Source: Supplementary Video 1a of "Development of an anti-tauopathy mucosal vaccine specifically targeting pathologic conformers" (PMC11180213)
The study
The authors make a recombinant human tau repeat domain (TauRD, amino acids 243-368), immunise mice intranasally with it and the flagellin adjuvant FlaB, and test the antibodies in vitro and the vaccine in P301S human tau transgenic mice.

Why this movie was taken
It is one of two live-imaging movies of an aggregation assay. No cells are filmed. Purified TauRD in PBS was held overnight at 4 °C with IgG purified from pooled serum of P301S mice after ten immunisations; heparin was then added to promote aggregation. By caption and file order this should be panel A, IgG from PBS-immunised control mice; the companion uses IgG from FlaB-TauRD-immunised mice. No label in the frames confirms this. Images are single-panel greyscale from an EVOS FL Auto 2 in a 96-well plate; no marker is stated. Methods give one scan every 3 h for 96 h, the supplement says 3 days. No clock or scale bar; black side bars are padding.

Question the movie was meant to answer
Does material in the well change over time with heparin and this IgG, and if so how and where?

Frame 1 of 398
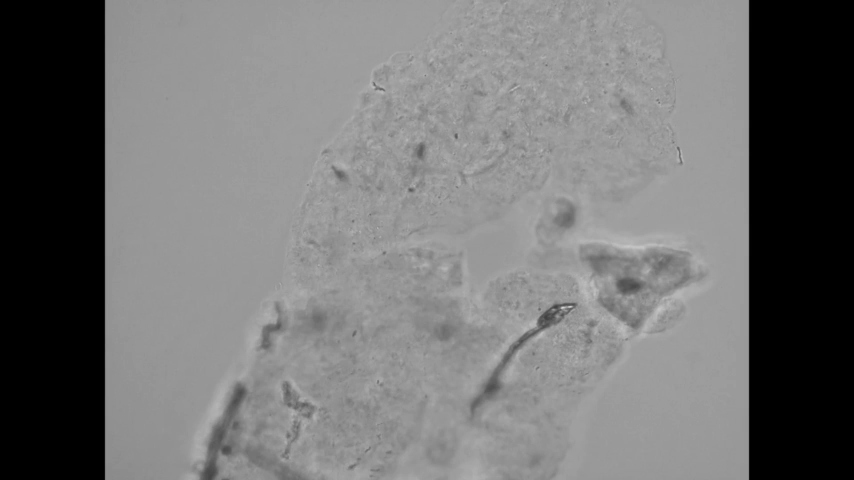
The system is a cell-free mixture of TauRD, mouse IgG and heparin. TauRD is the microtubule-binding core of tau, positively charged and largely unfolded in solution. It carries the short VQIINK and VQIVYK motifs that, in other work, stack into the β-sheets of tau filaments. Heparin, a polyanion, offsets the repulsion between chains and brings them together, so filaments nucleate and then lengthen by adding monomers. Antibody bound to the repeats could block either step. IgG from PBS-immunised mice, if this is panel A, should contain little TauRD-specific antibody, making this the reference for weakly opposed aggregation.

The well already holds condensed material: a broad, thin, granular sheet with a sharp edge against clear fluid, plus a dense angular flake, a dark strand with a swollen end and scattered small dense bodies. These resemble cells and fibres, but no cells were added. The sheet may be protein that clumped during the overnight hold or soon after heparin; precipitated IgG or stray debris, especially for the strand, is also possible. Single tau filaments, roughly 10–20 nm wide, are too thin to resolve here, and apparently unlabelled contrast cannot show amyloid. New aggregation must therefore appear as growth or thickening beyond this starting material.

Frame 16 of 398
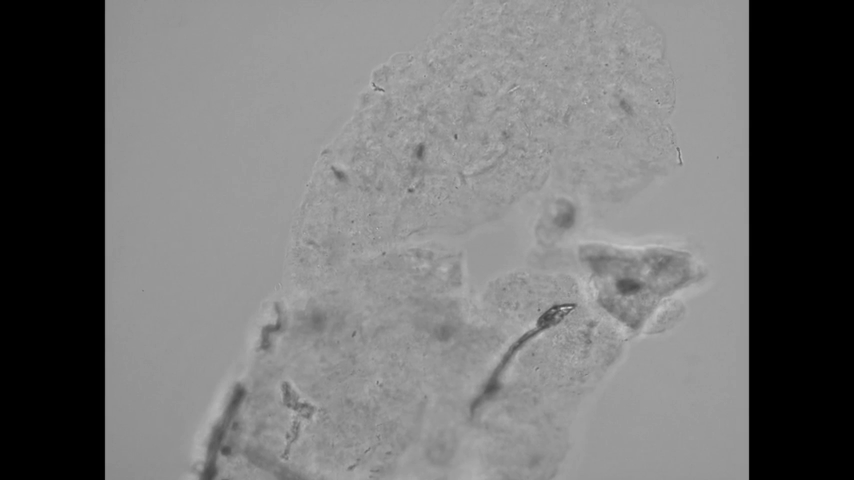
The condensed material neither grows nor dissolves visibly over this interval. The sheet keeps its edge and the clear gap beside the flake, while the flake and strand keep their outlines, so these bodies are probably settled on the well bottom or stuck together. Only a few isolated specks in the surrounding fluid differ between the two moments. They are more likely loose particles drifting in and out of view than new aggregates.

This does not mean TauRD is idle. In other heparin assays, tau nuclei and short filaments form before anything is large enough to see by light microscopy, so assembly could be under way below resolution. Equally, much of the protein may already have clumped before imaging began. If scans were 3 h apart, 398 frames must include repeated or interpolated images, so these 15 frames may span only about one scan. Stability this early says little about whether the IgG restrains aggregation.

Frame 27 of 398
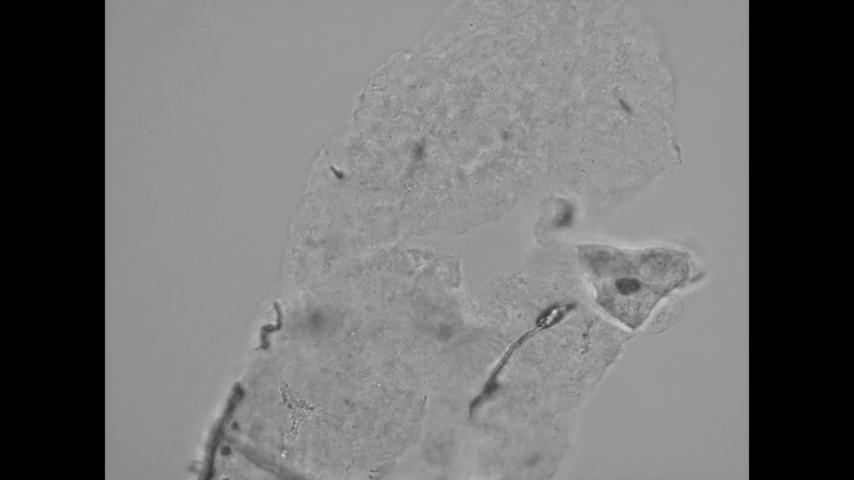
The condensed material keeps its extent and arrangement, so this interval gives no clear sign that TauRD has added visible mass. After holding still, the picture changes in one step: the angular flake, its rounded neighbour and the wavy strand at the sheet's margin sharpen, while a dense body, small specks and a hooked fragment in the upper sheet blur or fade, all without moving. That mix fits a focus shift better than growth and dissolution. The branched deposit in the lower sheet turning from dark to granular is probably the same effect, though partial break-up cannot be excluded.

The shift shows that the bodies lie at different heights, so they are held in or on a layered mass, not all settled flat on the well bottom as I suggested. The dark inclusion in the flake, a smudge until now, resolves into a compact, nucleus-like oval, so a shed squamous cell contaminating the well is a possible alternative to aggregated protein. Filament assembly below resolution remains untested.

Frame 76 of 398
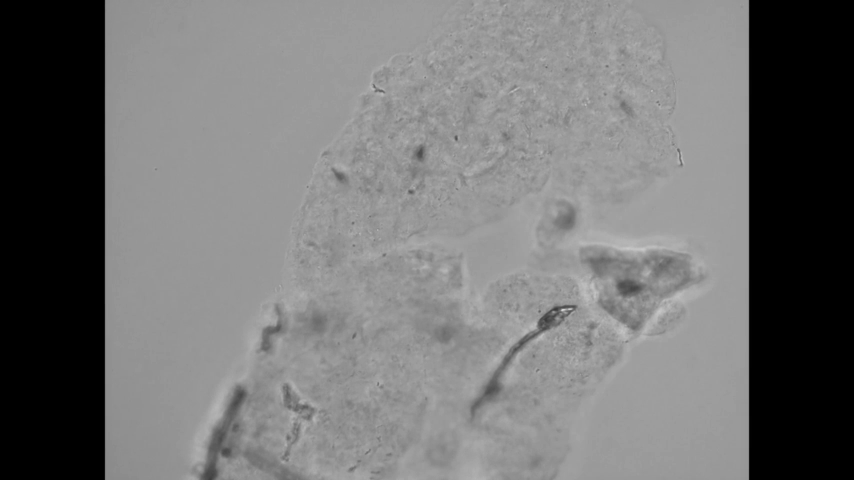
The condensed material still gains no clear mass: the sheet, its gap, the flake and the strand keep their size and spacing while their sharpness changes in steps. The flake and its nucleus-like inclusion blur again, while the branched deposit, the dense body and the hooked fragment at the upper sheet's margin regain contrast. This reversal makes the break-up I allowed for the branched deposit unlikely and supports shifting focus through a layered mass.

Small dense specks and short rods stand out in both parts of the sheet, along with a thin fragment on its outer edge. They are not new TauRD clusters: the same bodies lay at the same sites in the first scans, faded when focus moved toward the flake, and have now come back. Growth would have to show as enlargement beyond that starting size, and none is evident.

If the 33 scans that fill the movie were 3 h apart, this interval covers roughly 12 h. In many heparin assays tau filaments form within that time, so TauRD may be assembling below resolution, which leaves any IgG effect untested.

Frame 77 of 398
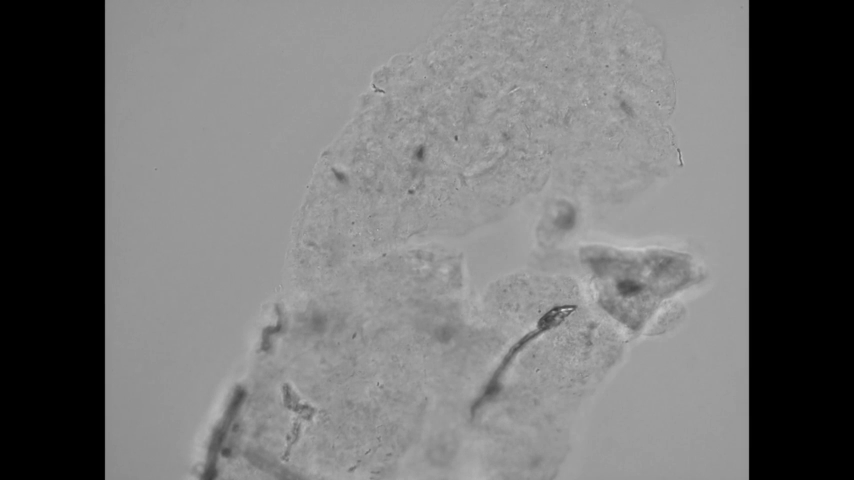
The condensed material does not visibly change over this single step. The sheet, the branched deposit, the strand and the flake with its nucleus-like inclusion match the previous moment, and so do the small specks and rods that had come back into view in the sheet. None of these has grown, merged or dissolved.

The match carries little biological weight. Each scan is held for 12 frames and both images fall within the same one, so no real time has passed for TauRD to add mass. A fair test of growth must compare separate scans at matching focus. Filament assembly below resolution, and any effect of the IgG on it, remain undecided.

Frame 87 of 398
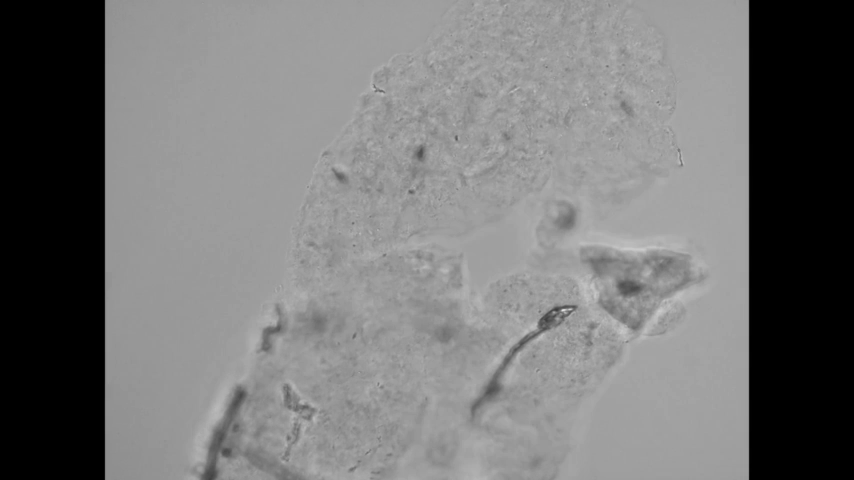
The condensed material neither gains nor loses visible mass here. The sheet keeps its edge and gap, the strand and branched deposit keep their outlines, and the flake holds its shape around the nucleus-like inclusion. The specks and short rods in the sheet, and the thin fragment on its outer margin, remain without lengthening or merging. Because focus stays closely matched, visible growth should have shown up as larger or darker bodies, but none appears.

These ten frames cross one scan step, probably 3 h, so this is only a short test. The clear fluid brightens by 2 to 3% at that step and collects no new aggregates. Filaments clouding the fluid would more likely dim it, so the brightening gives no hint of assembly and is probably illumination. Any continuing TauRD assembly is either below resolution or adding too little to see, and without the companion well this stability cannot be credited to the IgG.

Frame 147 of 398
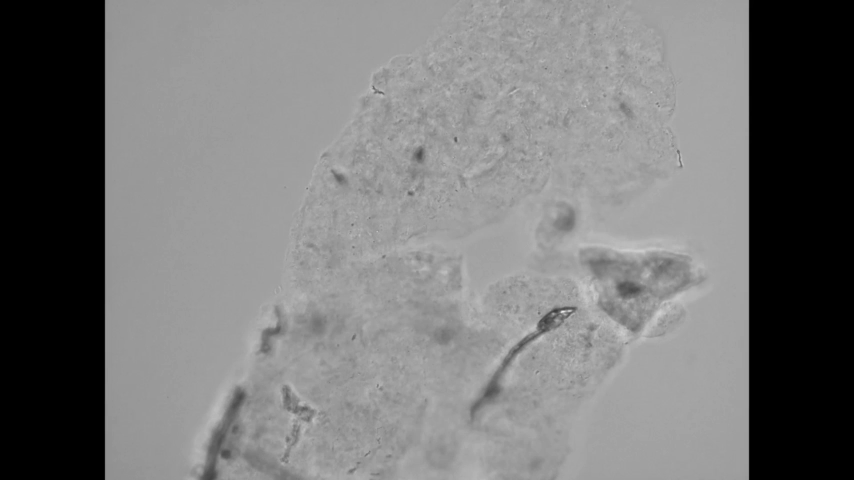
The condensed material gains no visible mass, and this is a stronger test than before because the two moments match closely in focus and, at about 33 scans per movie, probably lie some 15 h apart. The sheet keeps its edge and gap, and its specks and short rods persist without lengthening, merging or darkening. In between, some specks fade and return while the flake's inclusion sharpens and softens again, so the specks' earlier appearance was probably also focus rather than new TauRD clusters.

Material that was actively recruiting TauRD at a visible scale should have thickened over such a span. Most likely the sheet is inert, either protein that clumped before imaging or contaminating cell debris; the inclusion's constant size and place fit a nucleus but do not prove one. TauRD could still be forming dispersed filaments below resolution, or its free monomer may already be depleted. Neither possibility shows whether this IgG restrains assembly.

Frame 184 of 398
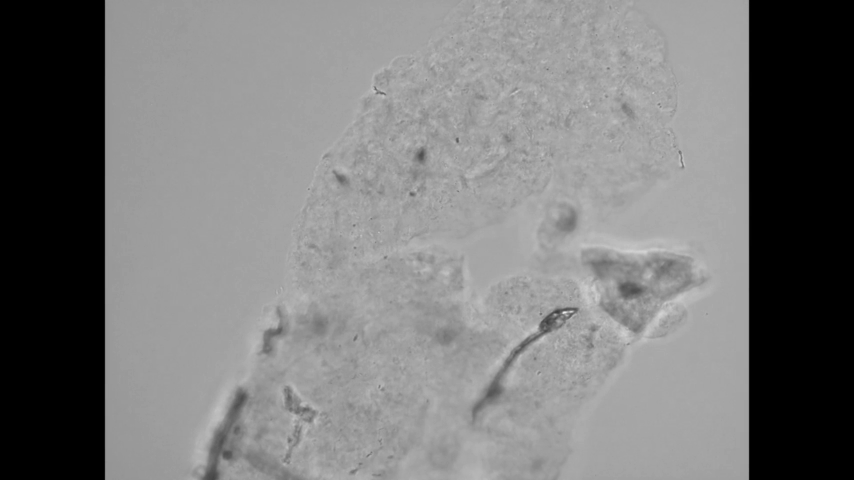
The condensed material again adds no visible mass and does not reorganise. The sheet, strand, branched deposit and flake keep the same spacing relative to one another, so the mass is neither contracting, spreading nor breaking up. Focus stays well matched throughout. The granules around the strand, the specks in the upper sheet and the flake's inclusion all persist without enlarging or merging, and no new aggregates collect in the clear fluid.

At about 33 scans per movie, this adds roughly 9 h, bringing the record to nearly half its length. In many heparin assays, tau assembly has plateaued by such times, so TauRD may already have finished forming filaments too small to see. My earlier word "inert" was too strong: protein inside the sheet could convert to β-sheet structure without changing its outline, and unlabelled contrast would miss that. The stability therefore argues against visible growth, not against aggregation, and reveals nothing specific about the IgG.

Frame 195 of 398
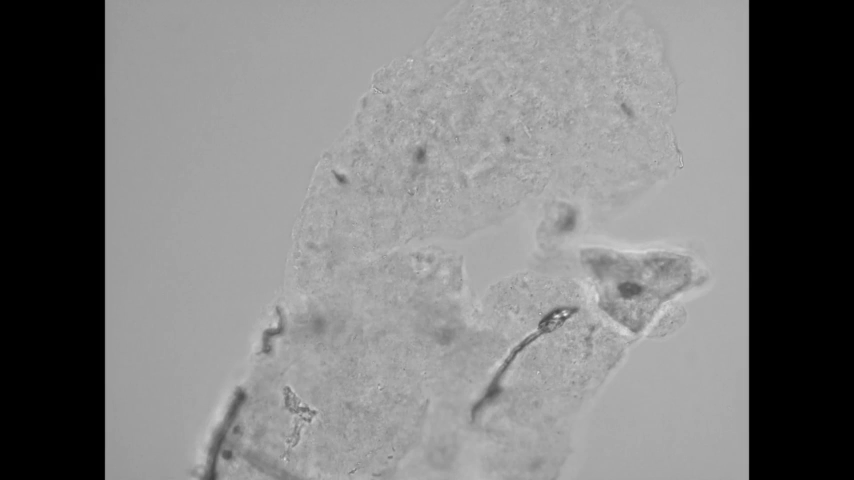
The condensed material again shows no sign of gaining or losing TauRD. After holding still for most of the interval, it changes in one step near the end, without any body moving. The flake's inclusion sharpens into a compact oval of unchanged size, while the small specks in the upper sheet fade, the hooked fragment and the thin one on the outer margin pale, and the branched deposit turns granular with bright edges.

Aggregates dissolving in the sheet just as protein condenses in the flake would be an odd coincidence. The same combination has appeared and reversed before, so refocusing, probably at a new scan, is the better explanation. The specks' fading is therefore no more evidence of disassembly than their appearance was of assembly.

The inclusion's crisper outline within a thin, angular body modestly strengthens the shed squamous cell alternative, though a dense protein clump remains possible. Submicroscopic filament assembly and any IgG effect stay untested.

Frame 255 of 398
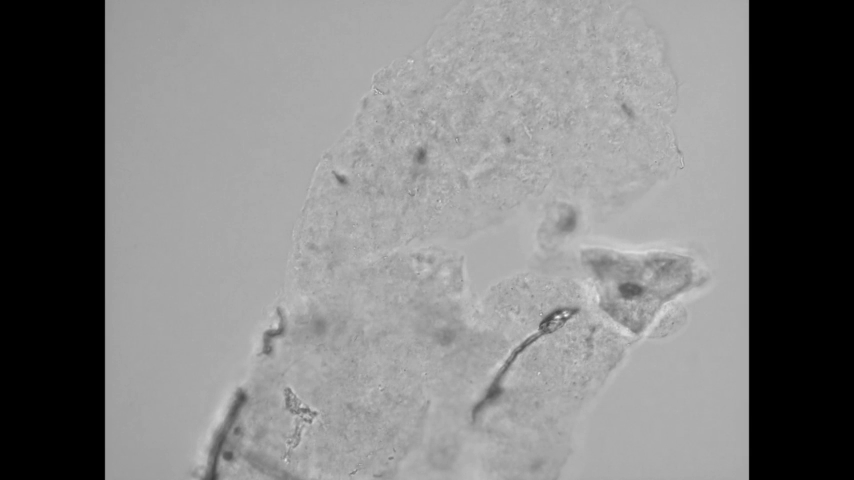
The condensed material still recruits no visible TauRD, and it does not dissolve either, over what is probably about another 11–15 h. The sheet, strand, branched deposit and flake keep their outlines and spacing, and the flake's inclusion stays sharp and the same size, so most of the interval is a fair comparison at similar focus. Small specks beside the flake's lower tip and in the upper sheet stand out briefly late on and then fade, which fits a slight refocus or loose particles better than clusters that form and keep growing.

The record is now nearly two-thirds through. Steady heparin-driven deposition onto the sheet should have thickened it or roughened its edge, so that route now looks unlikely at a visible scale. TauRD may be depleted, or held in filaments too small to resolve; the movie cannot tell these from inhibition by the IgG.

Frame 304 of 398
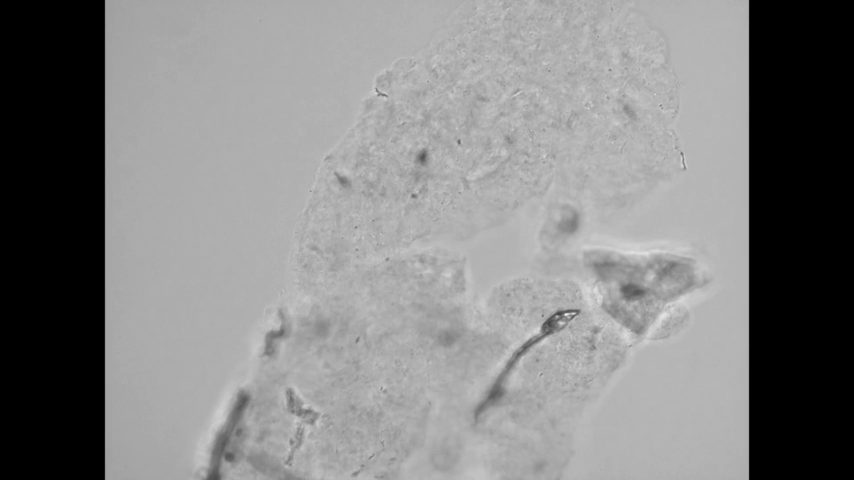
The condensed material still takes on no visible TauRD, and comparing like with like makes this firmer. The specks in the upper sheet and the thin fragments on its margins darken, vanish and return at the same sites and size. Each time, the flake's inclusion changes the opposite way, turning from a crisp oval to a smudge and back. TauRD clusters would not plausibly dissolve and re-form in the same spots in step with the flake, so these are fixed particles at another height, seen as focus alternates between scans. This corrects my last note: loose drifting particles are a poor explanation for the upper-sheet specks.

Within each focal state, over probably 6 to 9 h, the sheet, strand and branched deposit neither thicken nor break up, and the clear fluid gains no aggregates. Assembly has probably either plateaued or continues only in filaments too small to resolve. Inhibition by IgG would look the same, so its effect remains undetermined.

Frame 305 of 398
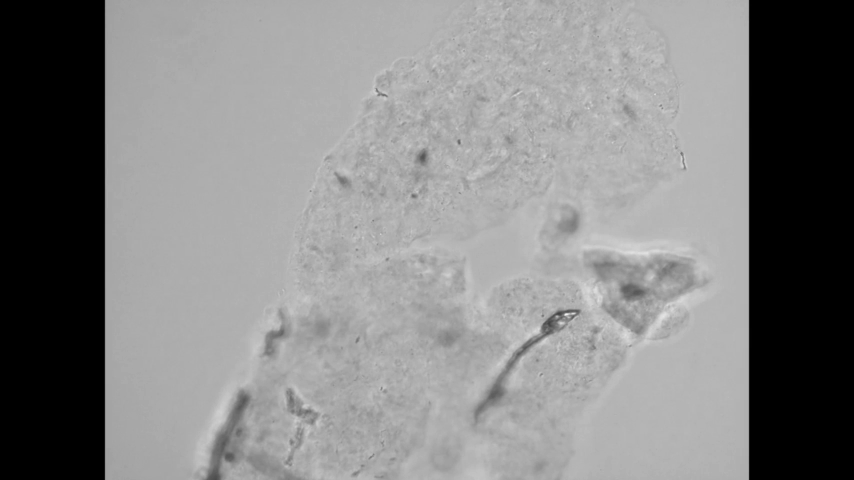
The condensed material does not visibly change over this single step. The strand with its swollen, vacuole-like end, the granular lobe beneath it, the sheet's margins and the flake all match the previous moment, and no speck appears, enlarges or merges in the sheet or the clear fluid.

Both images probably come from the same scan, since at about 33 scans per movie each would be held for roughly 12 frames. Little or no real time may therefore have passed for TauRD to add to existing aggregates, and the match cannot be counted as further evidence that assembly has plateaued. It does show that frame-to-frame variation is very small when focus is unchanged, so any real thickening between scans at matching focus should stand out. Filament assembly below resolution, and any restraint by the IgG, remain untested.

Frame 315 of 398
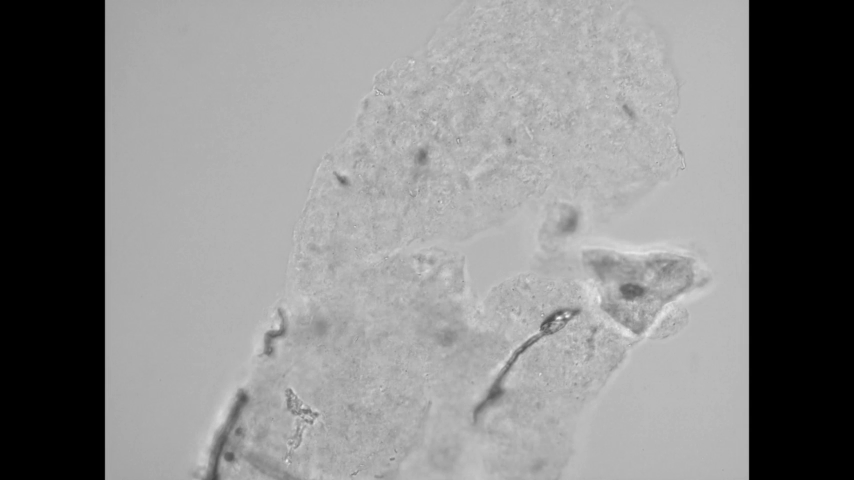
The condensed material again gains no visible TauRD. It stays almost unchanged for most of the interval, then shifts late in one step with nothing moving. The flake's inclusion tightens into a dark oval, and the wavy strand on the sheet's margin sharpens. The upper-sheet specks and the fragments on its edges turn from dark to pale at the same sites, and the branched deposit becomes granular and bright-edged. This repeats the earlier alternation, so refocusing, probably at a new scan, explains it better than clusters dissolving.

The dark-to-pale reversal adds one clue: the specks probably show up because they refract light, as small clumps of protein or debris would, rather than because they absorb it. The flake's inclusion stays dark in both states, so it is probably thicker or denser than its surroundings. That fits a condensed nucleus in a shed squamous cell, but also a compact protein clump. With roughly one scan step elapsed, submicroscopic filament assembly and any IgG effect remain untested.

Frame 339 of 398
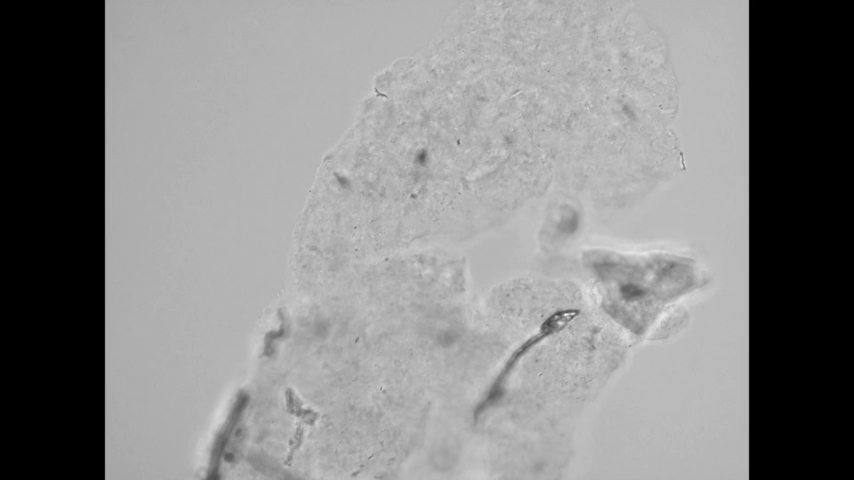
The condensed material still recruits no visible TauRD. Its one change is an early step that reverses the last: the flake's inclusion softens, the branched deposit turns solid and dark, and specks in the upper sheet and fragments on its margins go from pale to dark at the same sites. A pale point beside the strand's swollen end also turns dark in place. Nothing then enlarges or merges over what is probably one further scan, so refocusing again explains this better than new clusters.

Because these particles reverse together, they probably lie at a similar height, different from the flake's. They also sit in or along the sheet, while the neighbouring clear fluid shows almost none. Aggregates forming in solution and settling should have scattered over both, so the specks more likely belong to the sheet, although TauRD clusters sticking selectively to it are possible. Filaments below resolution and any IgG effect remain untested.

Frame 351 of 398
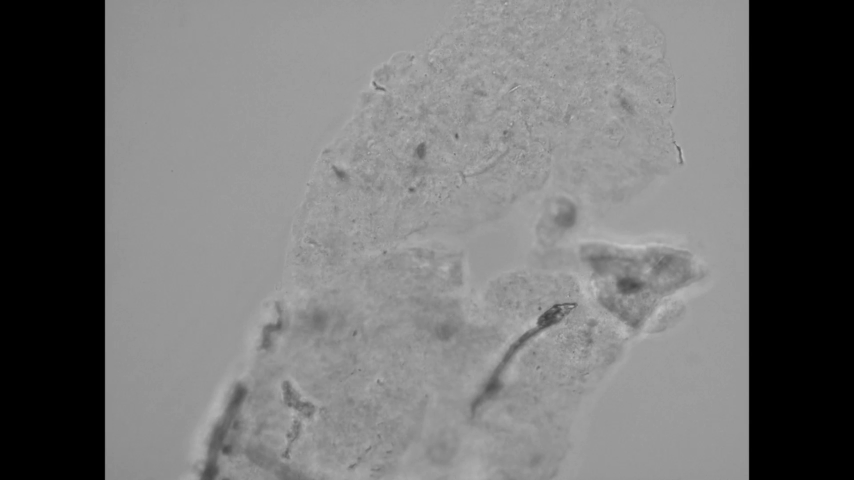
The condensed material still shows no clear addition of TauRD, but the whole mass jumps as one piece. The sheet, strand, branched deposit and flake shift together by about 1% of the field's width and keep their shapes and spacing. The jump returns them almost to where they lay in the first frame, undoing a slow creep that had built up in small steps over earlier scans and that I had not noticed. A mass being remodelled by aggregation would contract, bend or tear unevenly and would not spring back, so the stage or plate was probably reset at this scan.

The clear fluid dims by roughly 13 to 17% in the same step, back to its starting level after brightening gradually for most of the movie. Dispersed tau filaments scatter light and could cloud a solution, but clouding should build up slowly. In the companion well the material creeps, the fluid brightens and both reset at the same scan, so instrument changes explain them better than assembly.

Granules in the lobe beneath the strand and a curved line in the upper sheet stand out more, while the strand's bright, vacuole-like end dulls. Both sites already held these structures, so a new focal height explains this better than fresh filaments. Any IgG effect remains untested.

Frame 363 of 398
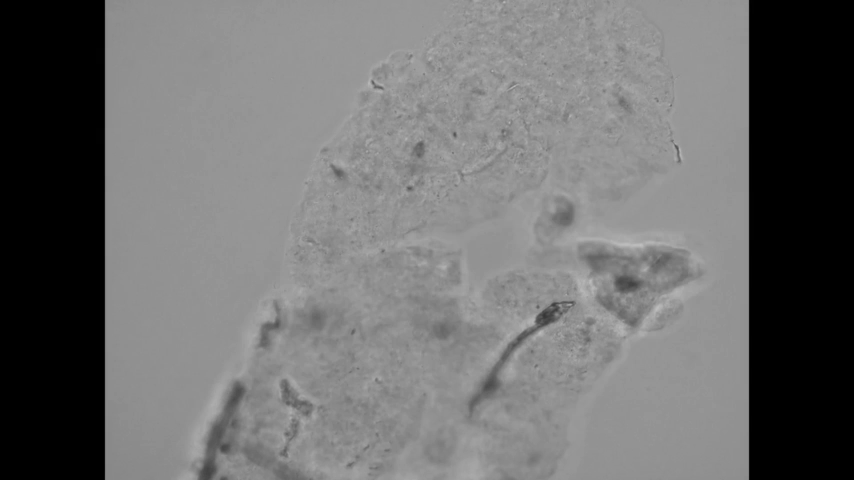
The condensed material still gains no visible TauRD, but the whole mass is displaced again. The sheet, hooked fragment, strand, branched deposit and flake all move by a similar, very small amount and keep their spacing. Nothing contracts, bends or tears, so aggregation is unlikely to be pulling on the mass. Rigid displacement of this kind has accompanied many scans, so small positioning errors as the stage returns to the well are the likeliest cause. Slow drift of the sheet as one piece cannot be excluded, because no fixed mark on the well is in view.

Granules in the lobe beneath the strand and short rods in the lower sheet change slightly in contrast, but they keep their sites and size, so a small focus change explains them better than new clusters. The fluid dims by a further 3 to 4% and still collects no aggregates; so small a change, late in the record, is weak evidence for clouding by TauRD. Filament assembly below resolution, and any restraint by the IgG, remain untested.

